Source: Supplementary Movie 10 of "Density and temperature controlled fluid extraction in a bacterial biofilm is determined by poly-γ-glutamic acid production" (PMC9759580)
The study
The authors dry a 3 µL droplet of B. subtilis onto biofilm-promoting MSgg agar and film the first hours of colony growth. They compare the wild-type isolate NCIB 3610 with strains carrying deletions in genes for parts of the extracellular matrix or its regulation.

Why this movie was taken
It belongs to the set on matrix mutants. The caption does not name the strain; from the text it is most likely a deletion of tasA (the fibrillar matrix protein) or bslA (the hydrophobin-like surface protein), but which one is unsure. It is a brightfield view from below, through the agar, in a single panel, with no fluorescent marker. Part of the colony is at upper right and bare agar is at left and below. Drying usually leaves more cells at the droplet's edge (the 'coffee ring'). This series was probably grown at 38 °C. The printed clock runs from 0 to 478 min, about 2 min per frame. Scale bar 500 µm.

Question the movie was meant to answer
How do the edge and the interior of a colony with an altered matrix change during early growth, where and when?

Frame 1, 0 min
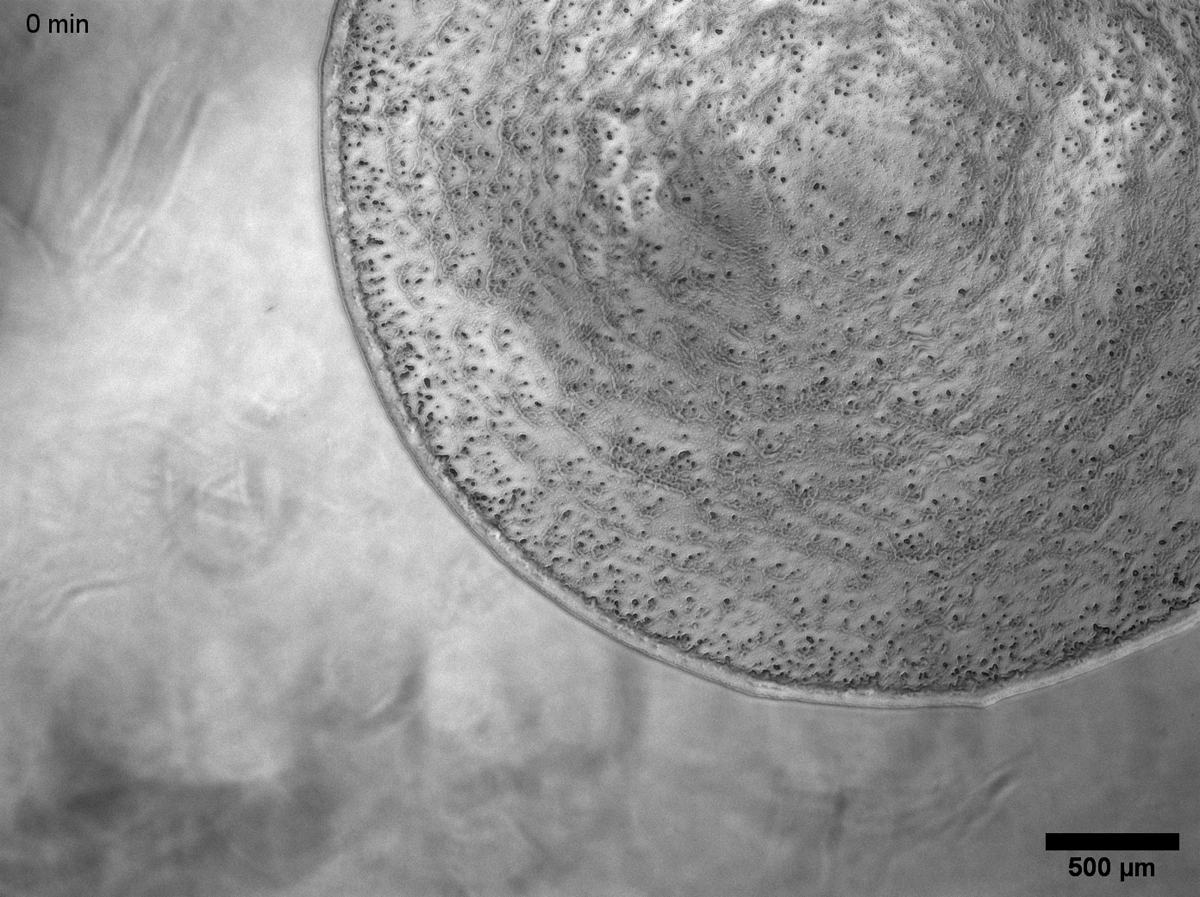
The system is a founding population of *Bacillus subtilis* left on biofilm-promoting agar by a dried droplet. In wild-type colonies, rod-shaped cells grow and divide, often staying linked as chains. Some then switch on matrix genes, producing exopolysaccharide, TasA fibres that help bind cells together, and a BslA coat that makes the surface water-repellent. How matrix helps a colony spread is debated: osmotic swelling has been proposed, but in one comparison of matrix mutants expansion came from cell division at the edge rather than fluid intake [PMC9486643]. Another secreted polymer, poly-γ-glutamate, can draw water into the colony and make fluid regions where cells move [PMC12934947]. This strain probably lacks TasA or BslA, so the movie tests which early behaviours of the edge and interior survive with an altered matrix.

At 0 min the colony is still essentially the droplet's footprint. Its smooth, sharp border probably marks the pinned contact line, and no cells are visibly advancing onto the bare agar. Inside it runs a pale strip about 75 µm wide, bounded on its inner side by crowded dark clumps; strip and clumps together are probably the coffee ring. The interior is sparser and patchy: scattered compact dark bodies, probably cell clusters, lie among fine thread-like networks that may be chains or aligned cells, arranged in rough arcs that probably record how the droplet dried. Single cells are not resolved, and one frame cannot show growth or motility. The rim therefore starts with a denser population than much of the interior, and may fill in sooner.

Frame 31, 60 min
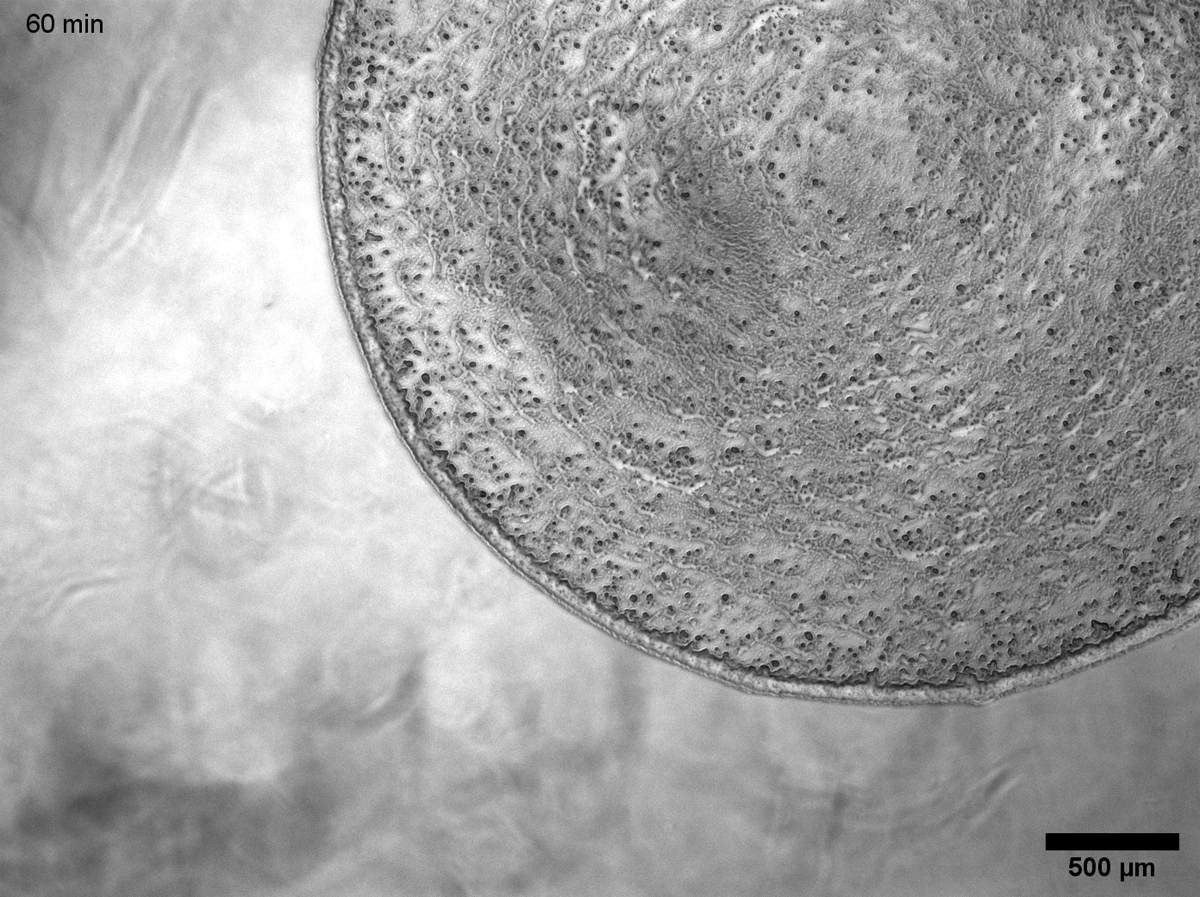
The founding cells are probably leaving lag and growing where the droplet put them, filling gaps rather than taking new ground. Just inside the rim, separate clumps have merged into a nearly continuous, ragged dark band, clearest along the lower edge. This fits the denser coffee-ring population closing up first. In the interior, the thread-like network has become coarser and more tightly packed, as expected if chains elongate and divide between their neighbours. The change is gradual and clearest in the second half-hour, though contrast and focus may exaggerate it.

The dark bodies look slightly larger but keep their places and arc-like arrangement, so there is no sign of bulk flow or large-scale mixing; swimming by single cells could go unseen at this resolution. The outer border has not measurably advanced. Growth is therefore still local, and probably too early for matrix-assisted spreading to matter, so this interval says little about the mutation's effect.

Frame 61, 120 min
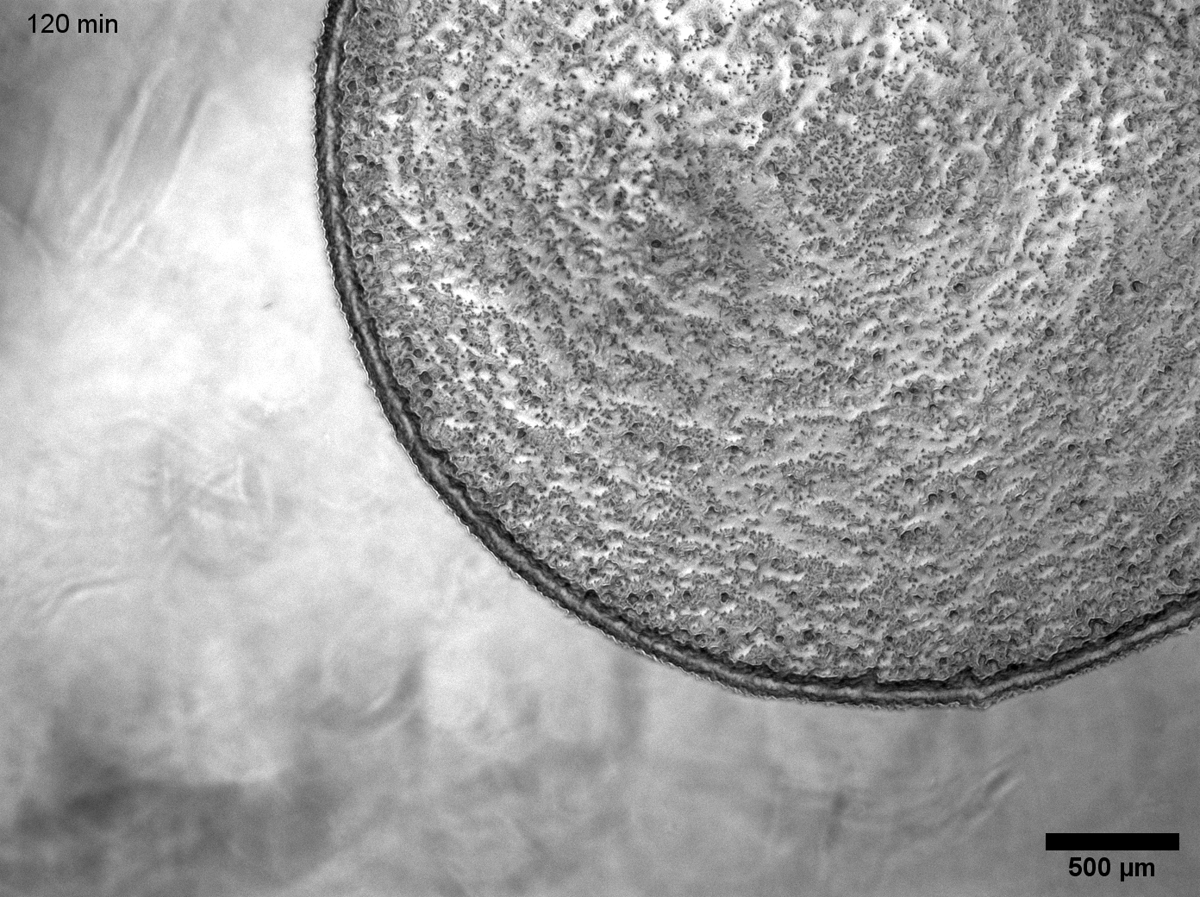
The population is probably now growing exponentially and starting to stack into layers, with rim and interior taking different forms. At the rim, cells have thickened and darkened steadily, most clearly after about 80 min, into a continuous double belt: a dark line at the old border and another along the inner clumps, with the paler strip between them narrowing. This is expected where dense coffee-ring cells pile up and scatter or bend more light. The outer border has turned finely serrated and has moved out by roughly 10-20 µm. Cells or short chains are probably just starting to push past the old contact line.

In the interior, the thread network breaks up from about 90 min, first near the centre, into countless small dark bodies with bright gaps between them. These are probably microcolonies thickening where chains buckle or bundle, although lensing by an uneven surface could exaggerate both. Most of the larger original bodies are still in place, and they are bigger than at the start although they have stopped enlarging, which fits clusters that grew where they were deposited; they are now simply outnumbered by the new small ones. The arcs persist, so there is still no large-scale mixing, and nothing yet identifies a matrix defect.

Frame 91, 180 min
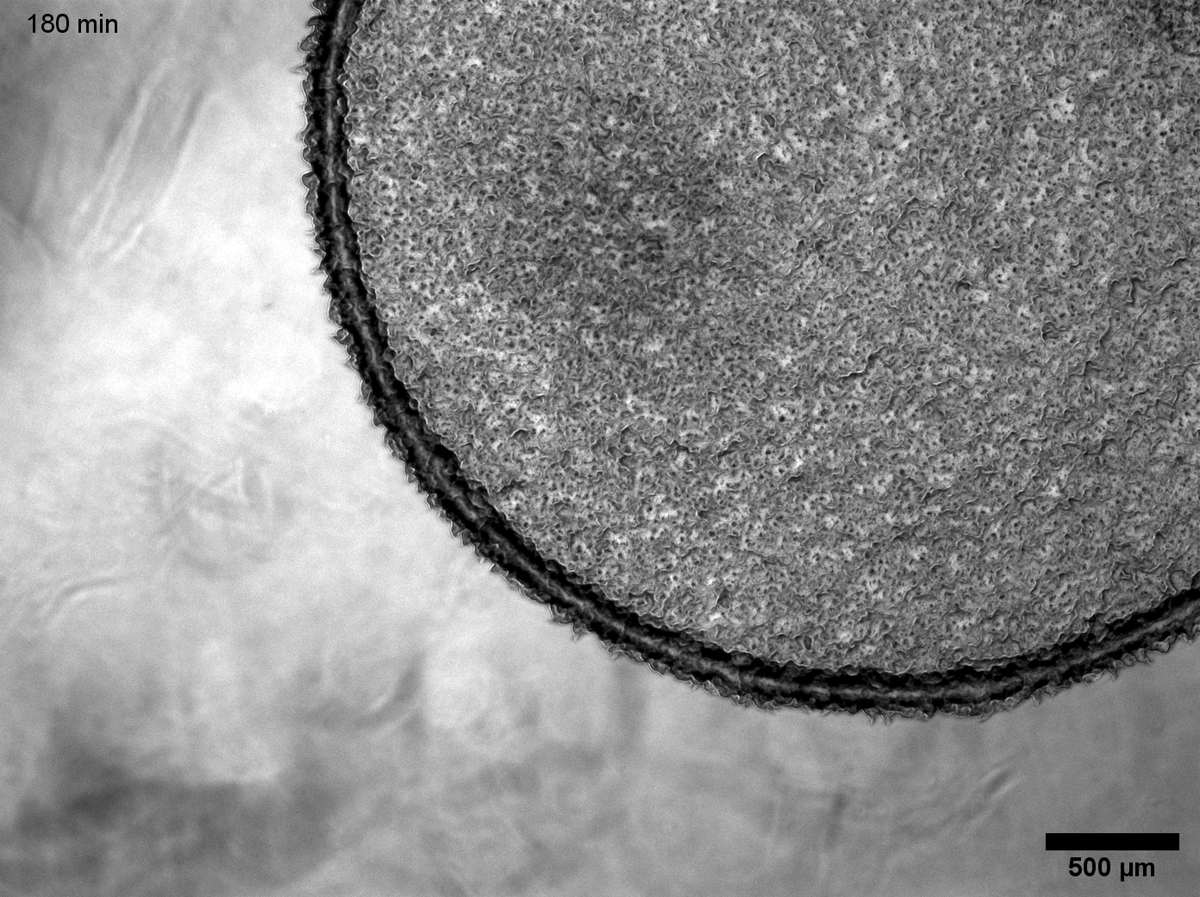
The colony is now expanding onto bare agar while its interior closes into a continuous layer. At the rim, the fine serration grows into pointed teeth, visible from about 140 min and pronounced after 160 min. The front advances by roughly 30-60 µm, and the dark belt thickens. The teeth are probably chains or bundles of chains that buckle and bulge outward as the crowded rim cells divide, so the push appears mechanical. Swimmers would be expected to leave a smoother or more diffuse front.

In the interior, growth fills the bright gaps, first toward the centre and last in a strip near the left rim, leaving a fairly uniform mesh of short, curved ridges. The drying arcs fade, but a distinctive cluster near the rim keeps its place until at least 160 min, which favours local filling over mixing. The dark dots now sit in the remaining bright spots and may be lensing features, so I am less sure they were microcolonies. If TasA or BslA is missing, this early advance does not require it.

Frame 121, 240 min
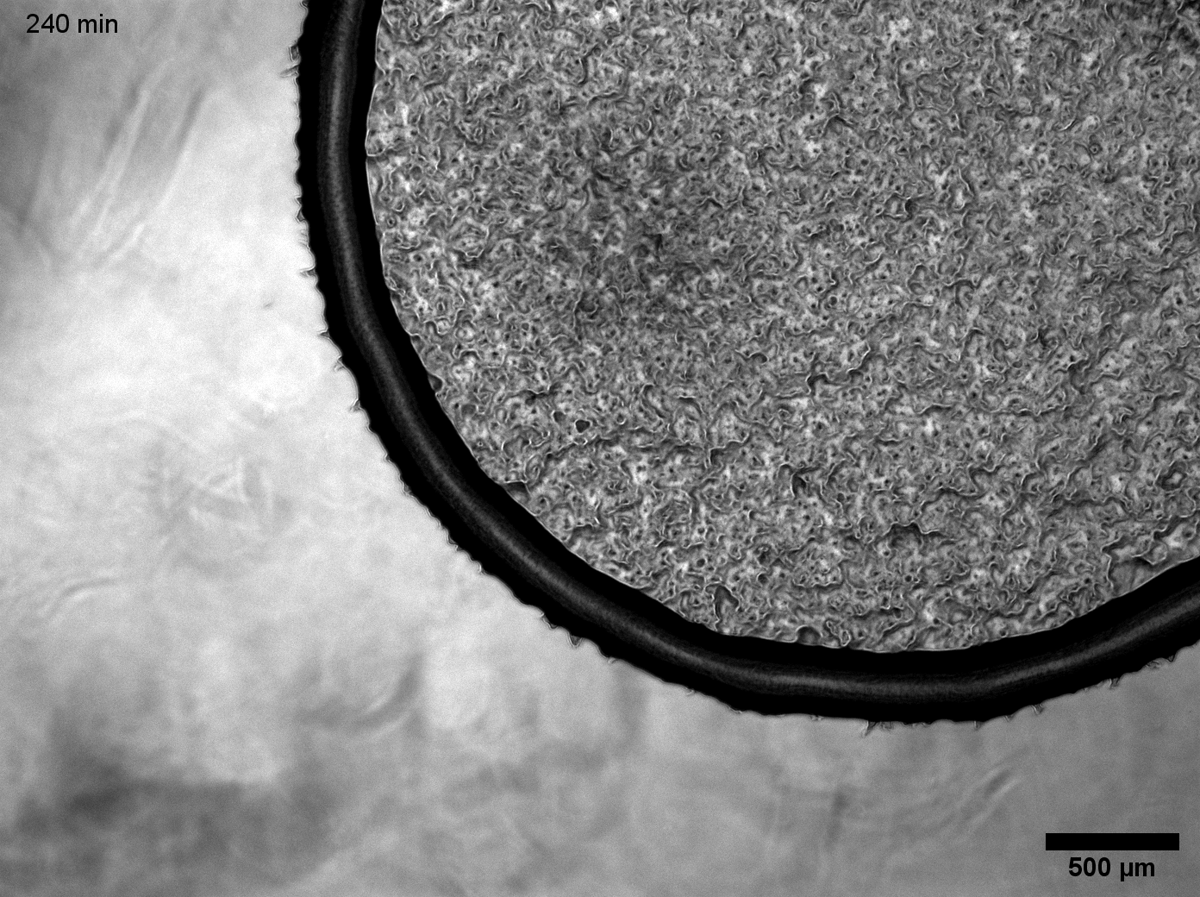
The rim is probably becoming a rounded, wet mound. Between about 190 and 200 min its ragged texture gives way to a smooth belt, and the broken pale strip that has run along its middle since the start joins into one continuous bright line. A curved surface acting like a lens, sending light away along its steep flanks, would probably do this. By 240 min the belt has doubled in width, from about 125 to 250 µm, mostly inward (roughly 80 µm). The front slows as the mound forms, from about 0.8 to 0.3 µm/min, and the smooth edge overtakes the teeth, leaving only their tips. Surface tension rounding a water-rich cell mass would explain this. In other *B. subtilis* biofilms poly-γ-glutamate draws in water and makes fluid zones with moving cells [PMC12934947], and in this species' isolate 3610 expansion is reported to slow while that polymer is made. It may be acting here, though neither polymer, water nor swimming is resolved. This weakens my purely mechanical view of the advance.

In the interior, the mesh coarsens into longer, higher-contrast folds, probably chain bundles still growing and buckling. Features beside the inner rim stay put as the belt reaches them, so the mound spreads over them rather than sweeping them along. A smooth rim could suit a weakened matrix, but without the wild type it cannot identify the strain.

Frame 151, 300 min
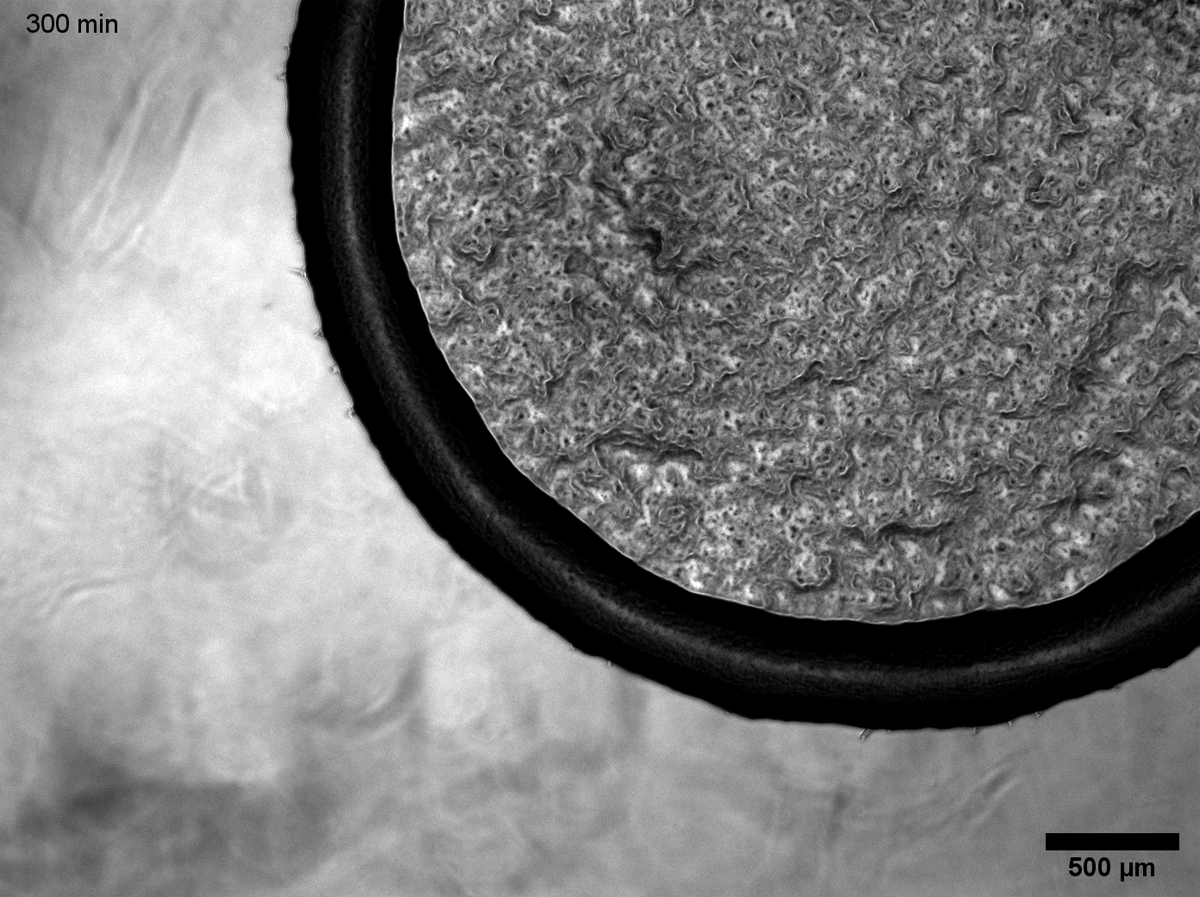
The rim population keeps building a rounded, probably wet mound, with its inner flank advancing over the interior faster than its front gains new agar. The mound widens steadily from about 260 to 390 µm, of which roughly 100 µm is inward and only 25-40 µm outward. Cell growth and water uptake could both swell it, and because the flanks look dark by refraction, its inner foot may partly be a change in slope. Its inner margin becomes smooth, and clumps beside it disappear beneath it, as expected if surface tension shapes a soft, fluid-like mass. The front absorbs most remaining teeth, leaving a few isolated spikes.

In the interior, some ridges link into longer, darker folds, clearest from about 260-270 min; one reaches about 400 µm, roughly parallel to the rim. Their near-fixed positions suggest local buckling of crowded, cohesive chains rather than flow. If TasA or BslA is missing, the remaining matrix or chain linkage is still enough for this early folding, though lasting wrinkles are not yet shown.

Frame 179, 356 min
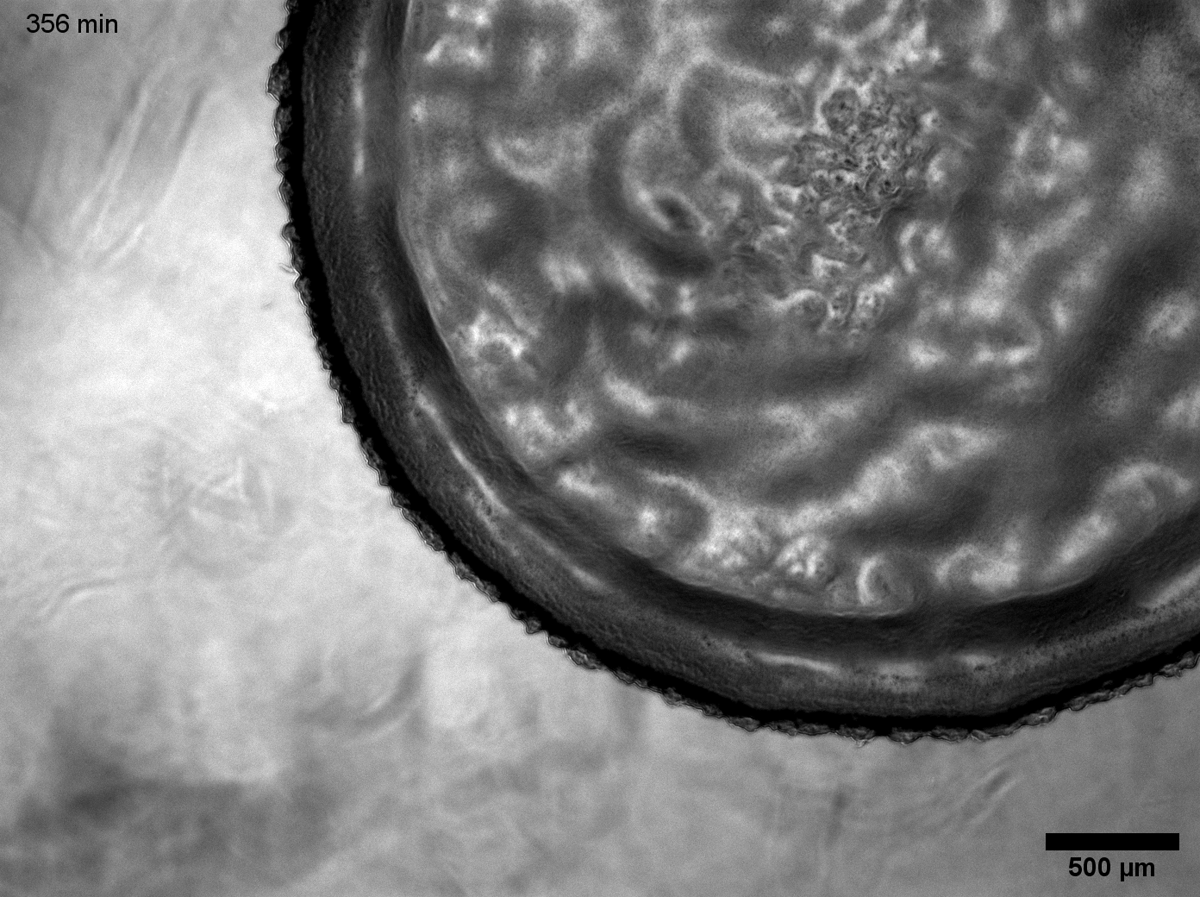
The interior is probably being flooded or loosened into a wet, fluid-like layer. From about 320-330 min, the fine chain mesh gives way to broad, smooth swells, first around the larger folds and beside the inner rim. The swells merge quickly after 338 min, leaving by 356 min one large textured island and small remnants near the rim. Focus loss is unlikely to explain this, since the island and the front remain sharp. Water uptake, perhaps with cells becoming motile, would let surface tension smooth the top; growth alone is less likely to erase ridges so patchily, although swimming is unresolved.

The rim lightens after about 340 min while its inner margin hardly moves, suggesting gentler flanks as the interior rises, the mound slumps, or both. Its front gains about 40-60 µm and regrows a scalloped fringe, probably cell bundles pushing outward again. The early folds now look less like lasting, matrix-held wrinkles than I suggested; without the wild type, this is not evidence of a matrix defect.

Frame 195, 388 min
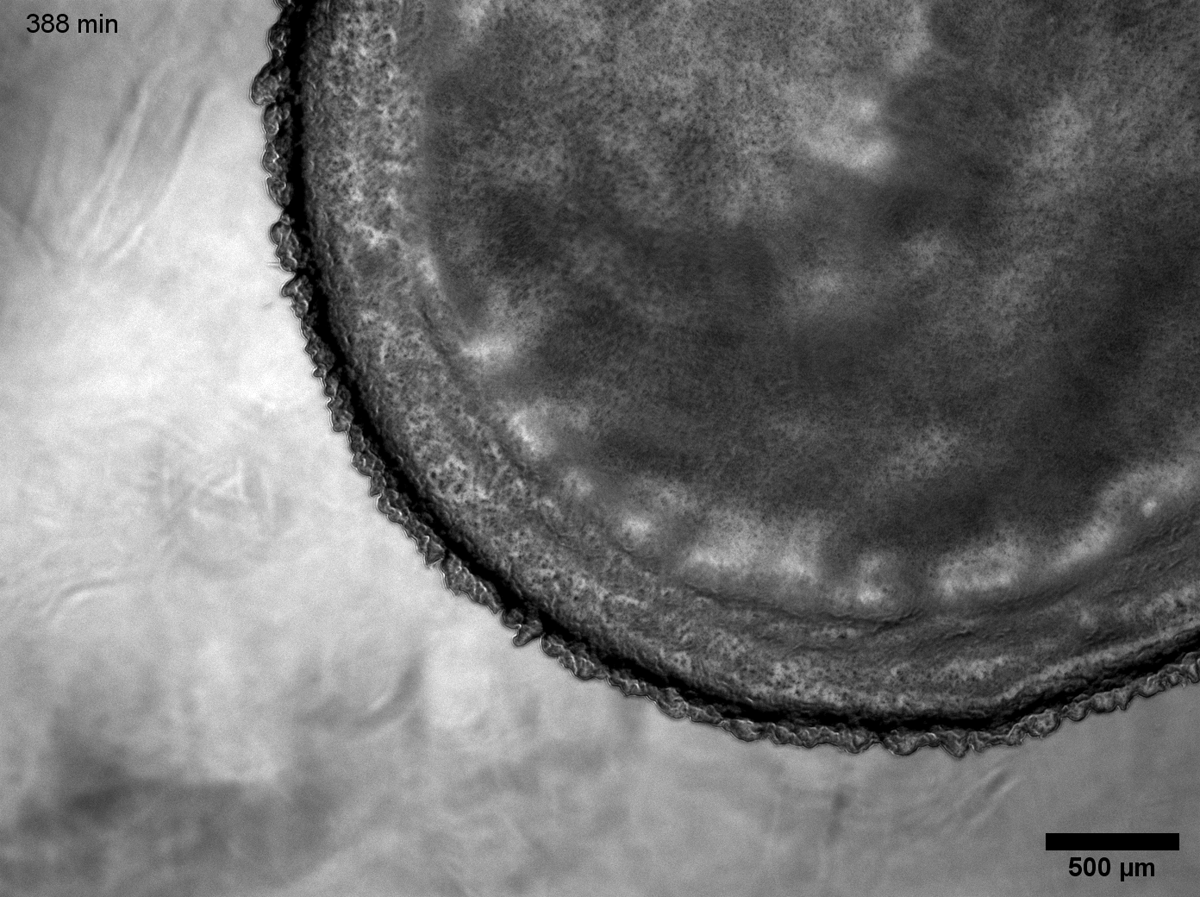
The smoothed, probably fluid-like layer now takes over the interior: the last textured island shrinks to a few bright folds by about 372 min and a blurred patch by 388 min. The swells then fade into a darker, more even layer with fine speckle, consistent with a levelling surface above a growing population. The bright spots inside the old rim margin fade but keep their places, so I still see no bulk mixing; motility remains unresolved.

The rim mound is probably flattening and merging with this layer. Its dark inner flank fades to a faint crease, and its bright central line, already in short pieces at 356 min, is gone by about 382 min, as expected if the lens-like curvature is lost. A coarse grain replaces it, perhaps cell clumps or fine surface relief.

Outside the rim's thin dark edge, which hardly moves, the lobed fringe roughly doubles in width, gaining about 35-60 µm (typically 43 µm, or 1.3 µm/min). This is four to five times the speed at 240 min, when the wet mound was building. Cohesive cell bundles probably now lead expansion while the wet front stalls. These cells evidently still hold together, whichever matrix component is missing.

